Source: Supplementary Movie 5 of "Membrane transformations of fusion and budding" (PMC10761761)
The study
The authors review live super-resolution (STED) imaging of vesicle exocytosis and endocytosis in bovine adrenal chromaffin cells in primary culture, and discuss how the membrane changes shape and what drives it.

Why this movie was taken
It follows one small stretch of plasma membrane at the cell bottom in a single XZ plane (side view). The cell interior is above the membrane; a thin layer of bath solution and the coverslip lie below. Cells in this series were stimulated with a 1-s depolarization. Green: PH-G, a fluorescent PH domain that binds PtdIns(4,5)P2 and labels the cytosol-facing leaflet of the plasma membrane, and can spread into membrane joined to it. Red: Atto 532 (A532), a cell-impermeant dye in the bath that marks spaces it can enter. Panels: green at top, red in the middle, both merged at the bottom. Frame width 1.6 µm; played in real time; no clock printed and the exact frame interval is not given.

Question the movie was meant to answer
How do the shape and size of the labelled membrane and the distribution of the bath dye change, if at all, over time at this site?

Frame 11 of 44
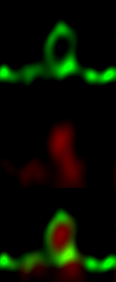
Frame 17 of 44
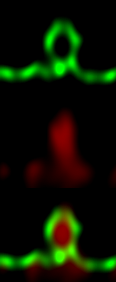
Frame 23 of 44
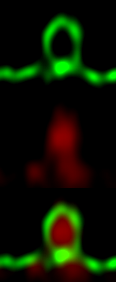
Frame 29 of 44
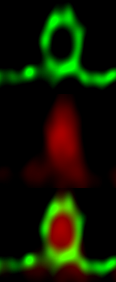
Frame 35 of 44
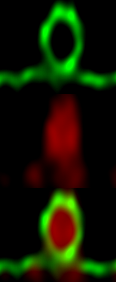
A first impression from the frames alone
The Ω-profile enlarges in width and depth, in two bouts with a pause, while its base stays narrow. Seen: after appearing, the profile neither flattens nor shrinks. It widens slightly to frame 17, grows clearly at frames 17-20, pauses, and grows again at about frames 25-33, to nearly 500 nm wide. PH-G still spans the base and no wide opening appears. Known: membrane stretches only a few percent, and osmotic pressure in these cells squeezes fused profiles. Inference: membrane is probably added through the neck against that squeeze by an active force. A pause followed by resumption suggests the driver switches on and off or meets resistance, rather than relaxing once. A wider part of the same profile drifting into the plane could also give apparent growth.

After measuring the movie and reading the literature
A fused vesicle grows, apparently in two bouts
After one secretory vesicle joins the cell surface it roughly doubles in cross-section while staying attached, which the paper already shows as "enlarge-fusion"; in this one event its top also moves inward in two spurts, a detail I did not find in the paper and could not reproduce in two other vesicles.

What speaks against the stronger claim comes first. The two-step growth is seen in 1 of 3 profiles tested; the same test was negative in Movies 3 and 6. In lumen area, growth during the "pause" (0.0036 ± 0.0007 µm²/frame) is not distinguishable from the second bout (0.0044 ± 0.0003), and neither outer width nor dye width needs two steps. The tests that would settle cause (actin imaging, perturbation, a second plane, many events) cannot be run on this material.

When a chromaffin-cell vesicle fuses, its membrane becomes continuous with the cell surface and appears in side view as an Ω, which often shrinks. This one enlarges. Between frames 11 and 44 the wall outline grows from 0.154 to 0.283 µm² and the lumen from 0.068 to 0.166 µm², with the bath-dye body widening too. Treated as a body of revolution the membrane area rises by about 80%, more than stretching can supply, so membrane was most likely drawn in through the neck. That inflow is inferred. PH-G always spans the base and no wide opening appears, but neck width cannot be measured.

A static upright profile sliding through the imaging plane is unlikely: the top of the lumen climbs 14 rows while the floor barely moves, where symmetric drift would lower it by as much. Neighbouring membrane is also stable during the first bout. A tilted profile remains possible.

The part that resembles two bouts is the position of the lumen top: it rises at frames 17-21, nearly halts until 28 and rises again to 34. A single smooth rise with correlated noise rarely gives this (0 of 150; p=0.02 of 60). Ring height and area give weaker support (p=0.03, 0.05). I keep "the apex advanced in two steps in this event" and drop "the driver switches on and off".

An apical spike lengthens at frames 26-29 before the second advance, resembling the actin-attached spikes of membrane budding (PMC9237132; Fig. 5). It persists through the plateau, the first bout has no distinct spike, and Movie 6 shows spikes without growth. Actin pull is untested; passive inflow fits as well.

The source paper presents this very event as enlarge fusion (Fig. 3b; text), and Fig. 6 gives enlargement no force label. Figs 2-6 and the supplement show no bouts. The 2020 original could not be opened. The main finding is therefore already reported.

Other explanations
1) Smooth growth with shape change and noise, the pause not being a biological state: about 55%. For: area does not separate gap from bout two, widths do not need two steps, 0 of 2 other profiles show it, lumen area in Movie 3 wobbles 0.09-0.14 µm² without a lasting trend. Against: lumen top p<0.02 in two runs. 2) Passive inflow by changing tension or osmotic squeeze as driver: about 40%, not separable here. 3) Lateral drift or tilt of a static profile: about 12%; evidence above. 4) Small vesicles added one by one: about 8%; steps would fit, but no figure-of-eight as in Movie 6 frame 430 or Fig. 4bI. 5) Brightness inflating the outline: about 3%; mean wall signal rises 130 to 194, but ridge and half-maximum lumen measures grow too. 6) Repeated or spliced frames: none found. Driver probabilities (actin, passive, vesicle addition, unknown) are separate from artefact probabilities.

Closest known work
Nearest opened: PMC10761761 itself: same event, same enlargement; what is left is only the two-step advance of the apex in one profile. PMC5013665 (opened): stay fusion in chromaffin cells may leave size unchanged, enlarged or partly shrunk, with spot width tracked; steps not found in passages read. PMC9237132 (opened): tip spikes on growing actin pull Λ-profiles inward; differs in starting from flat membrane. PMC8931529 (opened): actin assigned to pore expansion and shrink fusion; enlargement not found in passages read. Not openable: PMC7010319, Shin 2020, the original of this movie, which may hold a size-time trace; PMC5935532. Monck 1990 known only through the Fig. 3bII legend (down-steps larger than up-steps).

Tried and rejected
Fixed-threshold lumen areas (undefined in dim-wall frames); outer width at fixed grey level (leaked in frames 11-13); both neck metrics (one jumps between 41 and 414 nm); ring perimeter at frames 24 and 26 (contour glitch). First measuring script crashed. Spike as driver of both bouts: rejected for bout one. Two-step test on Movies 3 and 6: negative; Movie 6 was sampled every 3-5 frames and Movie 3's top is cropped, so these negatives are weak, though the same test does find the main event. Not possible here: many enlarging events, LifeAct with PH-G, actin or osmotic perturbation, volumetric imaging.

